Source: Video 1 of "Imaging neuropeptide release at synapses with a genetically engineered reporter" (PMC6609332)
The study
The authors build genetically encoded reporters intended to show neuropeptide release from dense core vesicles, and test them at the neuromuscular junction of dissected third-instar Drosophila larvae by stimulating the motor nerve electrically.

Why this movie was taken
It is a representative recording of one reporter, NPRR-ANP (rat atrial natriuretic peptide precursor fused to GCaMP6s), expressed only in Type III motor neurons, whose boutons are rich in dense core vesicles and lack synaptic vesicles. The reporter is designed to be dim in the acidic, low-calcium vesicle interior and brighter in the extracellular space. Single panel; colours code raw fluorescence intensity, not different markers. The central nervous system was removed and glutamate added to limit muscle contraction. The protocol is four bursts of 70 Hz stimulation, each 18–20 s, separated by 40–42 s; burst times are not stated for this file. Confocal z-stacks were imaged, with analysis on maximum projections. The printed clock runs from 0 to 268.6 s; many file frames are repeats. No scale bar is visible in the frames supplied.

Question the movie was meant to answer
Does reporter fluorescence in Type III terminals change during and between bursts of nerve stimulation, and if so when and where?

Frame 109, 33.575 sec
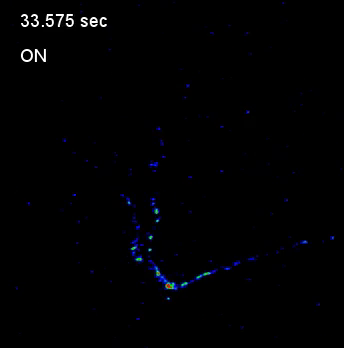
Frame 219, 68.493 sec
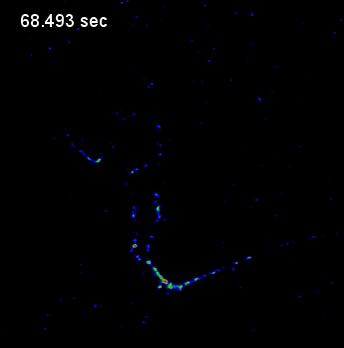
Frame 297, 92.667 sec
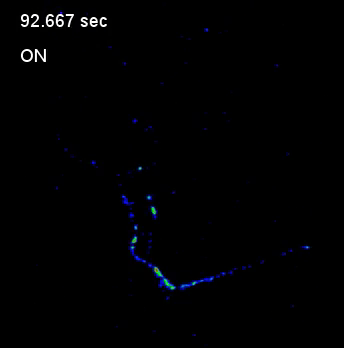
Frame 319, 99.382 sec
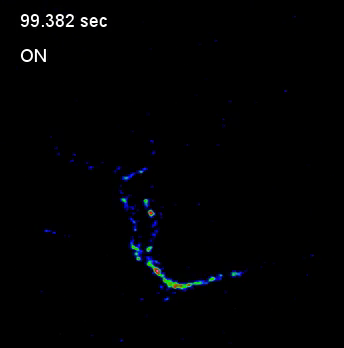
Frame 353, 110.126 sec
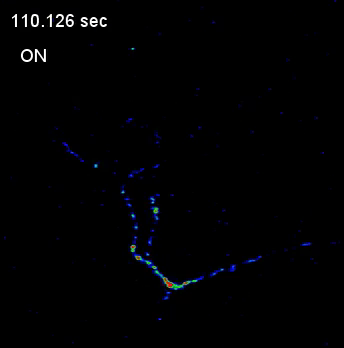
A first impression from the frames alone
Slow rise but fast loss: seconds to brighten, about one frame to return after firing. Seen: in bursts 1 and 2 the signal needed several seconds of 70 Hz firing to rise. After burst 2 it went from above rest to rest in one frame (within about 1.4 s), and no shared afterglow was visible after bursts 1 or 3. Bursts 1 and 3 had largely or wholly faded before firing stopped, so burst 2 gives the cleanest offset. Established: cytosolic calcium usually rises quickly and falls within a fraction of a second to seconds, while a protein of about 50 kDa or more can leave a fusion pore slowly. Inference: neither simple picture fits alone. The slow onset argues against a plain cytosolic calcium report, and the fast offset is surprising for full release and washout. One model that fits is a fusion pore that opens during firing, lets protons and calcium equilibrate while the reporter stays inside, then closes so the lumen re-acidifies. Calcium entering unfused vesicles remains open.

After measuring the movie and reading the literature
Peptide reporter brightens slowly, then fades quickly
During rapid nerve firing a reporter of peptide release in one fly larva took several seconds to brighten, had usually begun to fade before firing ended, and lost what was left within about one to four seconds, a pattern the original paper already plots and which does not by itself show that release pores open and then close around the reporter.

Type III terminals carry peptide in dense core vesicles, and this reporter should brighten when a vesicle opens to the outside. The first reader saw light build slowly during firing and vanish almost at once, and suggested pores that open and reclose around a trapped reporter. The tests that would decide this (bath recovery, surface quench, re-acidification block, faster imaging) are absent, and there is no second movie.

The evidence is mixed. A one-image return to rest holds in 2 of 3 testable offsets. It fails in burst 4, outside the reader's range, which had the most signal left when firing stopped and stayed raised for two images. Burst 1 cannot be used because it was already at rest. Most of the fading was not fast: half the peak was lost 4-9 s after the peak, much like the 4-8 s half-rise. Only the remnant at the end disappears quickly. For it, a pooled time constant near 1.5-2 s fits best and a 5 s tail would have been recognised, although display clipping could shorten the estimate. In the reader's favour, a fall straight to rest is rare during firing, 1-2 of 40-42 bright images, though falls of that size are common, 8-10 of 57 steps.

The slow rise is firmer: 4-8 s to half-height in all four bursts, with burst 3 beginning within 1.3 s. Tissue shift suggested before brightening in bursts 1 and 2 leaves late recruitment possible.

The reader's reasoning is half right. In the paper's control, cytosolic GCaMP6s in the same neurons rises at once but decays over many seconds. So onset and offset both argue against plain cytosolic calcium, and tetanus toxin removes the response. But fast loss is not surprising for escape: a protein this size can leave a small bouton in about a second (inference).

Pore closure with retained reporter stays possible and unproven. Kiss-and-run with a size cutoff is reported at this junction in other bouton types (PMC10357034), and the same paper calls these vesicles 'not very acidic', which weakens re-acidification as the switch. The authors already allow partial unloading and a contribution from unreleased reporter.

Fig. 2A plots the pattern and the text describes the late peak and early decline; Fig. 2-supp. 3 is only a schematic. What remains new is small: an approximate offset time, and peaks at 8-17.5 s, later than the text's 0.5-5 s.

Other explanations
1. Transient pore, reporter retained, lumen re-acidifies (the finding's model), as main cause: about 15%. For: kiss-and-run is reported as dominant for dense core vesicles at this junction, with a cargo cutoff above 32.4 kDa (PMC10357034). Against or untested: that paper calls Drosophila dense core vesicles 'not very acidic', weakening re-acidification as a strong off switch; its sustained label shows pore opening but cannot time closure; its boutons are type Ib and Is, not Type III. Nothing here separates closure from washout.
2. Calcium or pH change in unfused vesicles: about 15%. The authors cannot exclude it. Toxin block argues against it unless the toxin alters lumen chemistry.
3. Plain cytosolic calcium: about 3%. GCaMP6s in the same cells rises almost at once and decays over several to about 10-20 s by eye (Fig. 2B, Fig. 2-supp. 2C). The reader was right about onset, but the premise that a calcium signal would fall quickly fails for this sensor in this cell.
4. Movement, focus or display as main cause: about 7%; as a contributor to single-image steps, likely. Non-rigid shifts of several pixels occur, and one image in mid-burst 1 (44.3 s) fell nearly to rest. All four rises and ends nevertheless track stimulation in wide masks.
5. Late or uneven recruitment of the nerve causing the slow rise: about 5% as main cause; hinted by the displacement timing, untested.

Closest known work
Nearest, opened: PMC6609332 (source). Same reporter, cells and protocol, with slow rise and quick end plotted; it interprets release and depletion and leaves unreleased-vesicle sensing open. What is left as new: only an approximate offset time for one movie and the observation that its peaks are later than the text says.
Opened, passages: PMC10357034. Kiss-and-run pores of dense core vesicles at the Drosophila junction that exclude large cargo; differs in using dye-labelled Dilp2-FAP in type Ib and Is boutons and a sustained label. It makes cargo retention an existing idea.
Not openable: PMC4571301 (partial release) and PMC1386803 (nearly neutral vesicles), known only from citations in PMC10357034.
Search abstract only: PMC6783566, hippocampal synaptic vesicle dye release delayed by seconds; different organelle and species.

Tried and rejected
Guessed inverse colour scale: large residual, bright compressed colours mis-assigned; replaced by luminance and red+green. Its tight-trunk trace even went below rest during bursts, which came from trunk movement out of the mask as well as colour errors. Rigid registration changed the whole-terminal trace little (r=0.995). Branch kinetics: too noisy and displacement-prone to rank. My first argument that burst 2's last step is wholly ordinary: narrowed, since only its size is ordinary; a fall from above 3 SD to below 2 SD is rare in bursts (1-2 of 40-42). Per-burst time constants: burst 1 not identifiable and bursts 2-3 give upper limits only. Clipping test: display threshold can shorten apparent tails.

